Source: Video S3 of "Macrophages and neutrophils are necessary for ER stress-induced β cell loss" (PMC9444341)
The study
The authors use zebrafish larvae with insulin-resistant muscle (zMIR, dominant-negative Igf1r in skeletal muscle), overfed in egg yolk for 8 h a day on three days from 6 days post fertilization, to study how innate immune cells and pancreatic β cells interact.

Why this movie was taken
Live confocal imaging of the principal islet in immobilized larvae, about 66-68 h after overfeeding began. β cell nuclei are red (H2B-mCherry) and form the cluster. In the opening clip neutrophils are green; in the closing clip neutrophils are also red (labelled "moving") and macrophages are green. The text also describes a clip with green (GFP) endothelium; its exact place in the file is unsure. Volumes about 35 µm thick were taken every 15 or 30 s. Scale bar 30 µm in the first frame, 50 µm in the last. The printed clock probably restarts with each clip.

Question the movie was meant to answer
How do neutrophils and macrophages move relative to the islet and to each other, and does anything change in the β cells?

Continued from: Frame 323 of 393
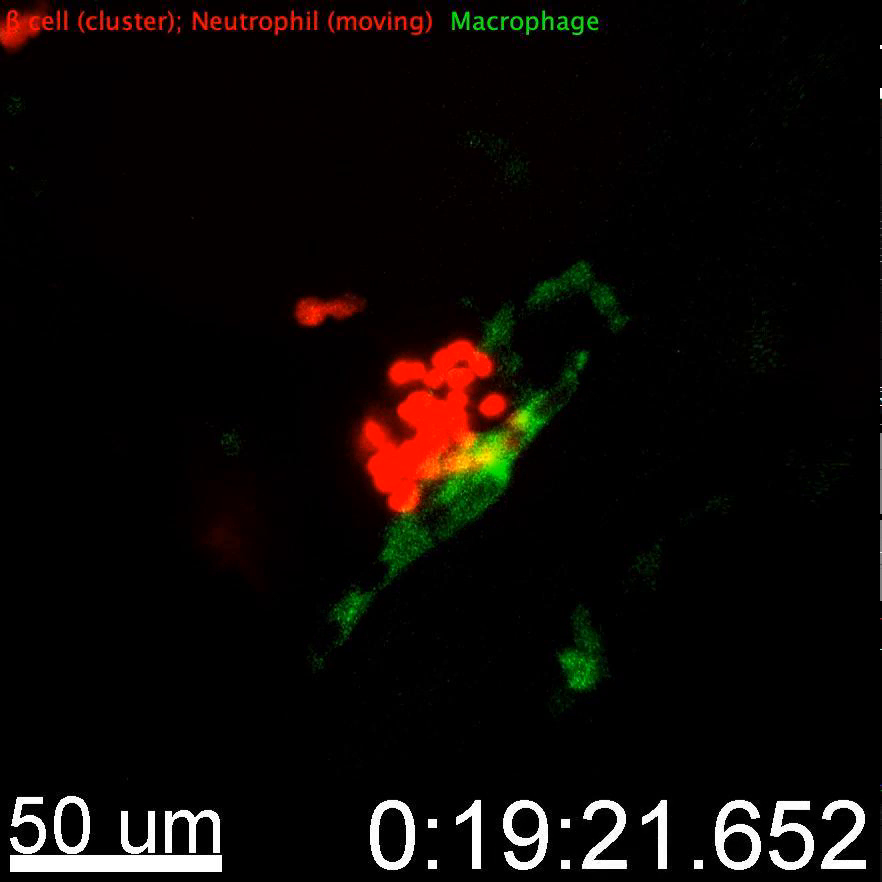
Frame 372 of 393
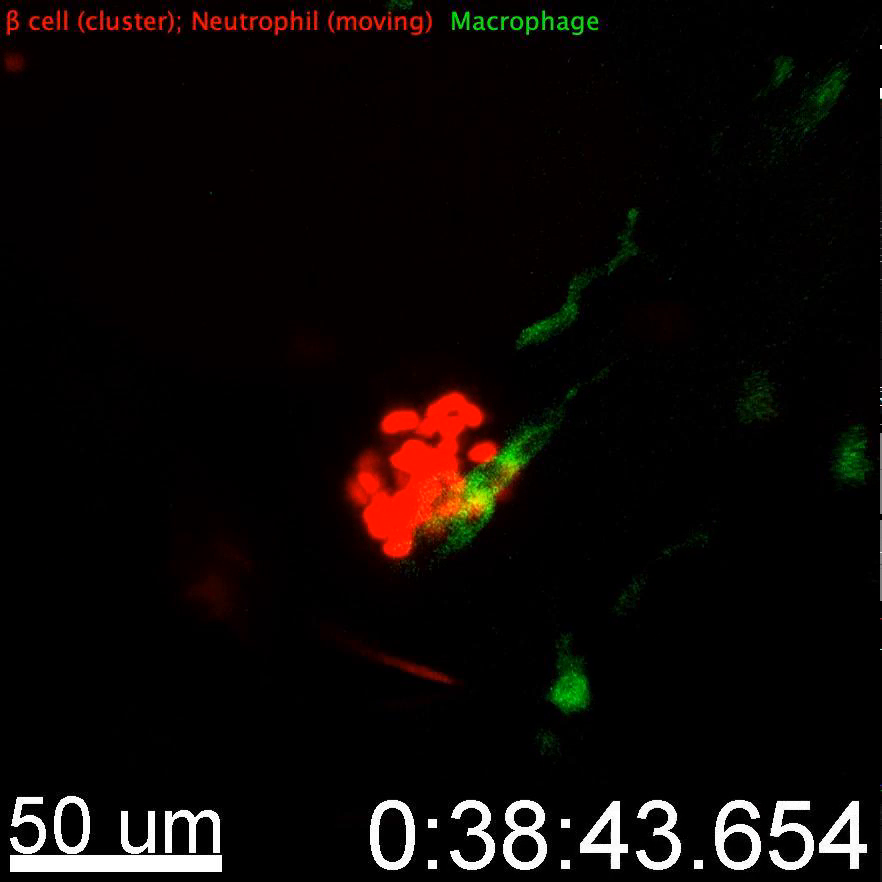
The macrophage-contacted border receives repeated brief neutrophil visits, some at the same spots. A neutrophil about 11 µm long overlaps the band at 25:16, within 2 µm of where one stood at 11:51 once tissue shift is allowed for. Smaller bodies, about 6–7 µm, lie on the outer side of the contact at 20:32, 28:50 and 36:44, the last two within about 2 µm of one place. At 32:24 one about 10 µm long abuts a solitary β cell nucleus on the same border, which is single again 24 s later, so this was not a division.

Each visitor is seen in only one volume, about 24 s apart, so these are fast, separate passages rather than one cell crawling between sites. The repeated spots point to a fixed route, probably a vessel beside the macrophages. Macrophages occupied the border first, so the order fits the claimed sequence, but shared use of a vessel explains it as well as chemokine recruitment. A thin streak about 25 µm from the islet at 38:43 is probably another blood-borne neutrophil.

The macrophage band loses its far tail, and the neutrophil opposite blurs in place, so depth drift probably contributes. β cell nuclei under the contact look dimmer and patchier; drift could explain this, and neither death nor engulfment is established.

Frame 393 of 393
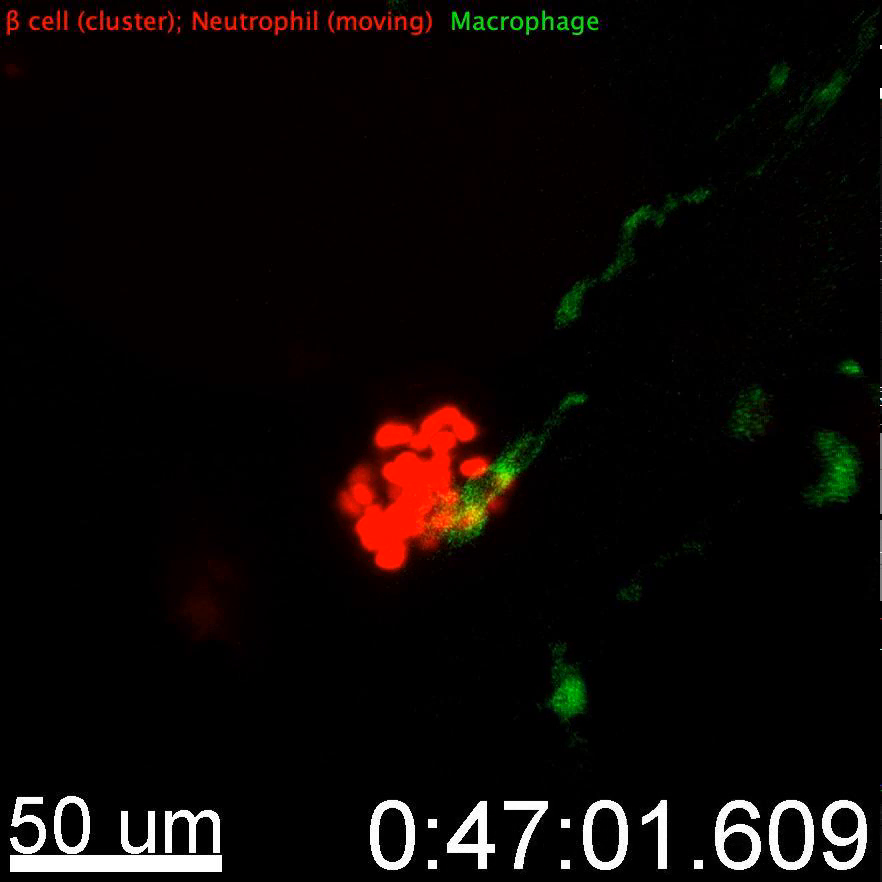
Neutrophils keep making brief visits while one macrophage group holds its contact with the islet and a neighbour migrates away. At 41:04 a neutrophil about 6 µm wide lies on the outer side of the contact, at the place used at 28:50 and 36:44, and at 46:36 one about 9 µm long lies some 3 µm from β cell nuclei near the band's inner end. Each is seen in one volume only. The returning use of one spot strengthens the case for a fixed route, such as a vessel passing the macrophages.

The slender macrophage beyond the islet advances its far end first, then draws in its rear after about 41:29. By 47:01 its rear lies about 11 µm and its front about 17 µm farther on, fitting actin-driven protrusion followed by contraction, perhaps along a vessel or tissue boundary. The contacting macrophage signal shortens at its outer tail, which thickens at the tip, probably partial retraction, though depth drift could contribute.

β cell nuclei keep their arrangement without visible breakup or engulfment. This clip thus shows sustained macrophage contact and repeated short neutrophil visits to the same border, an order that fits the claim, but no sign that the macrophages caused the visits and no proven β cell loss.

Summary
The islet's β cells release insulin into nearby vessels, which also bring leukocytes close. In clip A, neutrophils crawled around the islet and touched its edge (5:29, 10:59, 23:46, 31:05), while one edge nucleus faded to background by 23:46. In clip B, thin streaks along a vessel (0:00, 1:18, 6:30) were probably blood-borne neutrophils. Neutrophil signal worked to and fro in a small vessel leading to the islet from 8:41 to 28:42, and others passed along a vessel on its other side (22:11–30:00). Clip C replayed this: two nuclei beside the cleft faded by about 18 min and an edge nucleus gave way to faint bodies by 22:35. In clip D, one macrophage crossed the islet at about 1.8 µm/min, leaving after 31:46; neutrophils made one-volume visits throughout, several on ground it had left (14:22, 38:35, 44:38, 52:12). In clip E, macrophages held one border for 47 minutes while neutrophils visited it briefly, from 11:51 to 46:36, some at the same spots. Most β cell nuclei kept their arrangement.

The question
The movie answers partly. Movement is clear: neutrophils pass, touch for seconds to a minute or two, or linger in a vessel (frames 10–24, 51–103, 200–262, 304–392), whereas macrophages move slowly or hold prolonged contact (frames 194–235, 274–393). Whether they enter the islet is unproven, because depths are combined. Neutrophils do visit sites a macrophage held earlier (frames 212, 244, 252, 262) or still holds (frames 304, 338), but they also visit other sites, one before the macrophage arrived (frame 200). The order is therefore supported and the cause is not. Nuclei are candidates for loss in clip A (frames 7–20) and clips B and C (frames 112–186), but drift is not excluded and no sustained neutrophil contact preceded their dimming. A separate control recording of one larva, sampled every 65 s, showed no macrophage or clear neutrophil contact in 64 minutes; elsewhere macrophages rarely visited wild-type islets [PMC6361155]. One larva cannot show that overfeeding or insulin resistance caused the visits.

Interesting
1. Neutrophil signal lengthened and shortened in the vessel leading to the islet for 20 minutes (clip B). It could be a neutrophil testing adhesion in a narrow bore, one pushed by pulsing flow, or several in turn. Confidence is high that the site stayed occupied, low on mechanism. Filling vessels with dextran, tracking single photoconverted neutrophils and blocking integrins would separate these.

2. In clip A one edge nucleus faded to background while a neighbour about 5 µm away kept most of its brightness. In clip C, endothelium beside the fading cleft nuclei dimmed with them, which favours tilt there. β cell death is therefore moderately likely in clip A and less certain in clip C. A caspase reporter, full depth stacks and neutrophil depletion would test it.

3. Neutrophils returned to the same spots: twice within 2 µm beside the clip E macrophages, three times at another spot, and on vacated macrophage ground in clip D. A vessel used by both cell types, or cues left by macrophages, could explain this. In mouse islets, resident macrophages sit against vessels [PMC5938291]. Confidence is high for the repeated visits, low for recruitment. Imaging both leukocytes with endothelium, before and after macrophage depletion, would decide.

